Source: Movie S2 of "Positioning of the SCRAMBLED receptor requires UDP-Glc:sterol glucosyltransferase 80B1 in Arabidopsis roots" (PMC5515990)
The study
The authors examine Arabidopsis thaliana roots carrying mutations in UGT80A2 or UGT80B1, genes for enzymes that attach glucose to membrane sterols. They ask whether these mutations affect how epidermal cell files become root-hair (H) or non-hair (N) cells, and they look at regulators of that choice.

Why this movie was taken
It shows living root epidermal cells of a ugt80B1 mutant, focusing on two adjacent cell files; a separate movie shows wild type. Green is SCM:GFP, a fusion of SCRAMBLED, a membrane-associated receptor-like kinase involved in positional signalling. Red is probably propidium iodide marking cell walls, as in the matching still figure; the movie legend does not name it. Red and green overlap appears yellow to orange. Single panel, confocal time-lapse, one image every 10 s, 20 frames (about 3 min), played at 7 frames per second. The legend gives a 10 µm scale bar, but none is visible in the frames seen. No label says which file is H or N.

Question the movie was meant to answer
Where is SCM:GFP within the cells of the two files in the mutant, and does its distribution change over time?

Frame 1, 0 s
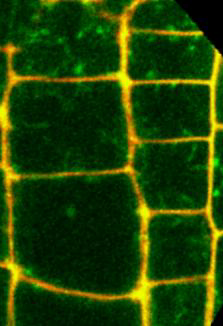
The root epidermis sorts its cells into hair (H) and non-hair (N) files by position: normally, cells over the cleft between two cortical cells become H and cells over a single cortical cell become N. SCRAMBLED (SCM), a receptor-like kinase, helps cells read that position. In other work, SCM signalling lowers WEREWOLF transcription in H-position cells, and SCM itself becomes more abundant there (PMC3925829). UGT80B1 glucosylates membrane sterols, so its loss could alter the membrane in which SCM sits or is trafficked; the movie tests where SCM:GFP resides and whether it moves.

At the start, SCM:GFP lies mainly at the cell periphery, overlapping the probable propidium iodide wall stain, as expected for a plasma-membrane receptor. The signal is strongest along longitudinal walls and at corners, but the wall stain is strongest there too: their ratio stays between about 0.7 and 1.0 on nearly all walls, so lateral enrichment is not shown. A longitudinal wall carries membranes of both files, too close to resolve, whereas a cross wall belongs to one file. Cross walls of the narrow file are only about 20% brighter than those of the large-cell file, and no brighter relative to wall stain. The shorter cells may be the H file, since meristem trichoblasts are normally shorter (PMC4513926), though identity is unlabelled and may be disturbed here. Both files also hold intracellular SCM:GFP in puncta and short strands, possibly endosomal or secretory compartments, while the dim interiors are probably largely vacuole.

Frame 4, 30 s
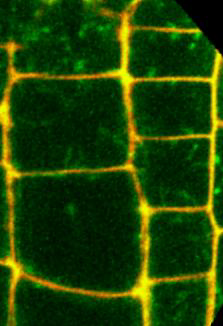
SCM:GFP forms two pools, and neither redistributes over 30 s: the receptor at the cell periphery holds its pattern, and most internal compartments stay where they are while flickering in brightness and outline. Longitudinal walls and corners keep the strongest signal in both files, so any exchange between membrane and interior is too slow, or too balanced, to alter the visible distribution.

Inside the uppermost large cell, the crowded puncta keep the same overall arrangement, and a larger one beside its lower cross wall stays put. A faint strand in the large cell below dims by 20–30 s. In the third narrow-file cell, an elongated body with a bright spot at each end becomes brighter at its upper end as the lower end weakens. These could be endosomal or secretory compartments held in cytoplasm pressed between vacuole and membrane; tilting through the focal plane could produce the same flicker. Nothing shows movement toward or away from the membrane.

All the walls shift together, and cell lengths change by less than about 0.2%, so elongation is not yet clear.

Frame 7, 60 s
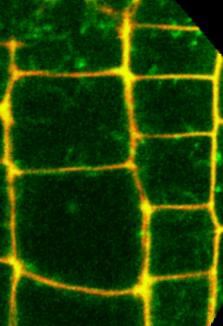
The intracellular SCM:GFP flickers in place, with no visible net transfer to or from the cell periphery. Several compartments keep their positions relative to the walls for the full 30 s. These include the large spot above the lower cross wall of the uppermost large cell and the small bodies against the upper cross walls of the narrow file, perhaps held by cortical cytoplasm or the cytoskeleton.

Elongated compartments vary most in brightness, but they do not relocate. In the third narrow-file cell, the lower end of the elongated body dims by 40 s, partly recovers at 50 s and is faint again at 60 s, while its upper spot remains. A second strand, running to the outer longitudinal wall, has been at the same place since the start and keeps nearly the same length and brightness. Local reshaping or focal shifts therefore explain most of the change, though rapid transport could be missed at 10 s sampling.

A faint body within the lower large cell also persists, possibly in a cytoplasmic strand crossing the vacuole. Peripheral SCM:GFP stays stable in both files.

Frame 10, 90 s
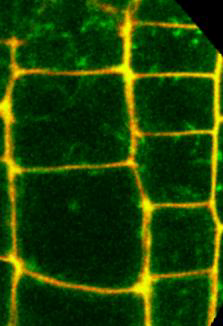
SCM:GFP compartments keep changing outline while staying near the same stretches of cortex, so local remodelling still explains more than long-range transport. In the second narrow-file cell, the body above the lower cross wall, present since the start and blurred at 60 s, sharpens by 70 s into a short oblique strand that is still there at 90 s. In the third cell, the upper spot and the lower end of the elongated body are joined at 70 s, then stand apart as two spots by 90 s, at the places they have occupied from the start. This could be a beaded tubular compartment whose link dims, or two bodies lying close together, perhaps along the cytoskeleton; tilting out of focus could look the same.

In the lower large cell, the signal inside one lower corner fluctuates between a compact spot at 70 s and a broader patch at 80–90 s, without a lasting build-up. It probably marks compartments in the thicker corner cytoplasm, and nothing shows them fusing with the membrane. The cell's central body and the bodies against the narrow-file cross walls persist, and peripheral SCM:GFP remains unchanged in both files.

Both files have lengthened by about 0.2–0.4% since the start, a trend that slow elongation or slow tilting of the root would both produce.

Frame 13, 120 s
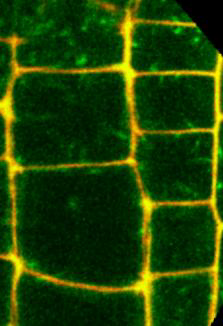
SCM:GFP compartments keep returning to similar shapes at the same sites, which favours reversible reshaping, or tilting through focus, over permanent break-up. In the third narrow-file cell, the two spots seen at 90 s are joined again as one elongated body by 110–120 s, so the compartment had not come apart for good. The neighbouring strand toward the outer longitudinal wall stays throughout. The oblique strand in the second cell shortens at 100 s, lengthens again by 110 s, then dims slightly.

In the uppermost large cell, a curved cluster near the shared longitudinal wall dims at 120 s but keeps its place, and the large spot above the cross wall remains. Even this crowded cell therefore shows little relocation of compartments. The corner signal in the lower large cell is slightly weaker than at 90 s, with a compact spot inside it at 120 s. Peripheral SCM:GFP holds its pattern in both files, with no visible net transfer.

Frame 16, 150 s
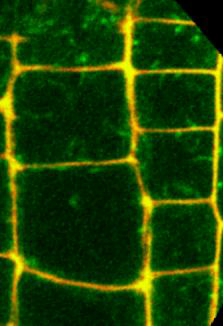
SCM:GFP compartments remain tied to local stretches of cytoplasm while changing shape, with no visible net transfer to or from the cell periphery. In the second large cell, the oblique strand beside the shared longitudinal wall contracts to a compact spot by 130–140 s, then stretches back toward the wall by 150 s, spreading much the same signal over a longer body. In the third narrow-file cell, the elongated body is faintest at 140 s and partly recovers by 150 s, while the strand near the outer longitudinal wall and the spot under the upper cross wall persist. That outer strand has kept its place since the start, so it is probably held along the cytoskeleton or in a stable cytoplasmic strand.

The same narrow-file cell has a diffuse band beside its shared longitudinal wall, a little sharper at 130–140 s but present from the beginning. It is probably cortical cytoplasm; it does not show receptor leaving the membrane.

The lower large cell's central body changes outline but stays put. Peripheral SCM:GFP keeps its pattern in both files.

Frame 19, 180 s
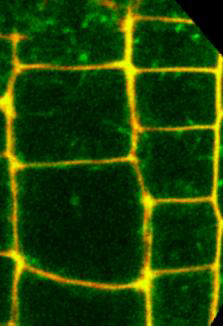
SCM:GFP compartments again reshape at fixed sites, while the receptor at the cell periphery stays where it was. In the second large cell, the body beside the shared longitudinal wall remains bright and by 170–180 s continues as a faint oblique line farther into the cell. This could be a tubular compartment extending, or a longer stretch of it tilting into focus.

In the third narrow-file cell, the elongated body below the upper cross wall shows only its upper spot at 160 s, regains a fainter lower end by 170 s and keeps it at 180 s, while the strand near the outer longitudinal wall persists. The lower large cell's central body also remains, so it is probably held in stable cytoplasm.

Over three minutes, both files keep a stable peripheral pool and internal compartments that flicker but hardly relocate, with no visible net transfer. Balanced exchange could be hidden. Cell lengths have crept up steadily, by about 0.8% along the narrow file and 0.5–0.6% in the large-cell file, which fits slow elongation, though gradual tilting of the root could contribute.

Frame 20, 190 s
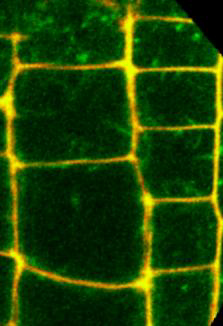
SCM:GFP compartments are still reshaping in place in the last 10 s, and the peripheral receptor again holds its pattern in both files. In the third narrow-file cell, the spot below the upper cross wall and its fainter lower end even out into one thin curved strand of nearly uniform brightness, while the strand at the outer longitudinal wall stays put. In the second narrow-file cell, the spot above the lower cross wall lengthens into a short oblique strand. The oblique strand in the second large cell also persists, now thinner and more even.

The lower large cell's central body is slightly dimmer, and a spot in the lowest narrow-file cell is brighter, but both had already varied this much earlier, so they say little about whether focus shifted. Flexible endosomal or secretory compartments, perhaps aligned along the cytoskeleton, would fit.

In this mutant, SCM:GFP therefore reaches the periphery and stays there for about three minutes, its mean wall signal changing by only about 3%. Slower redistribution, or exchange that balances out, would not show here.

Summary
SCRAMBLED (SCM) is a receptor-like kinase that helps root epidermal cells read their position and become hair or non-hair cells. UGT80B1 glucosylates membrane sterols, so its loss could affect the membranes that hold or carry SCM. In this mutant, SCM:GFP forms two pools in both files. The peripheral pool, probably at the plasma membrane, keeps its pattern from 0 to 190 s, with mean wall signal changing by about 3%. The internal pool, in puncta and short strands, flickers but hardly relocates: in the uppermost large cell, the puncta pattern correlates almost as well across 180 s (0.77) as across 10 s (0.80); in some narrow-file cells it drifts more. In the third narrow-file cell, a body with two bright ends stays at one site throughout while its link and lower end fade and recover, ending as a thin curved strand, and a strand at the outer longitudinal wall persists for the whole movie. In the second large cell, an oblique strand contracts by 130–140 s and stretches again by 150 s. These are probably endosomal or secretory compartments held in cortical cytoplasm, though tilting through focus could mimic some changes. In other work, SCM-GFP is internalised by endocytosis and degraded in the vacuole, and a small part of the internal signal colocalises with a late-endosome marker (PMC6465271). Both files lengthen steadily, by about 0.5–0.9% over the movie, which fits slow elongation or slow tilting.

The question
Largely answered for distribution. SCM:GFP lies mainly at the cell periphery in both files, with an intracellular pool in puncta and strands, and neither pool visibly redistributes in about three minutes. Cross walls belong to one file, so they allow a comparison: those of the narrow file are only about 20% brighter than those of the large-cell file, and about equal relative to wall stain. In the wild-type movie, the file its legend calls H, whose cells are shorter but wider, has cross walls about 1.9 times brighter than the N file at 90 s, once little of the signal is saturated. The H–N difference is therefore much weaker in this mutant root. Absolute levels cannot be compared: wild-type wall GFP falls by a third in 90 s, probably by bleaching, whereas the mutant's does not, so imaging settings probably differed. Internal bodies occur in wild type too, mostly in the N file; the mutant has them in both files. This is one root each, no label identifies H or N in the mutant, and balanced exchange would be hidden.

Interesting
First, the mutant's wall GFP follows the wall stain closely from place to place (correlation 0.84, against 0.48 in wild type), and longitudinal walls are bright in both. The receptor may be spread evenly over the membrane, without file preference or lateral enrichment, or some wall stain may reach the GFP channel. I am moderately sure of the pattern but not its cause; imaging unstained roots, or mutant roots without GFP, would separate these.

Second, a faint, roughly transverse strand near the outer side of the second large cell recurs at the same site from 0 to 190 s, as does the outer strand of the third narrow-file cell. SCM compartments may align along cortical microtubules or actin. My confidence is low; co-imaging cytoskeletal markers and applying oryzalin or latrunculin B would test it.

Third, the uppermost large cell holds many puncta, whereas the lower large cell has few beyond its persistent central body. Trafficking may differ with cell stage, but an optical section grazing the cortex is at least as likely. Z-stacks with endosomal and tonoplast markers would separate these.

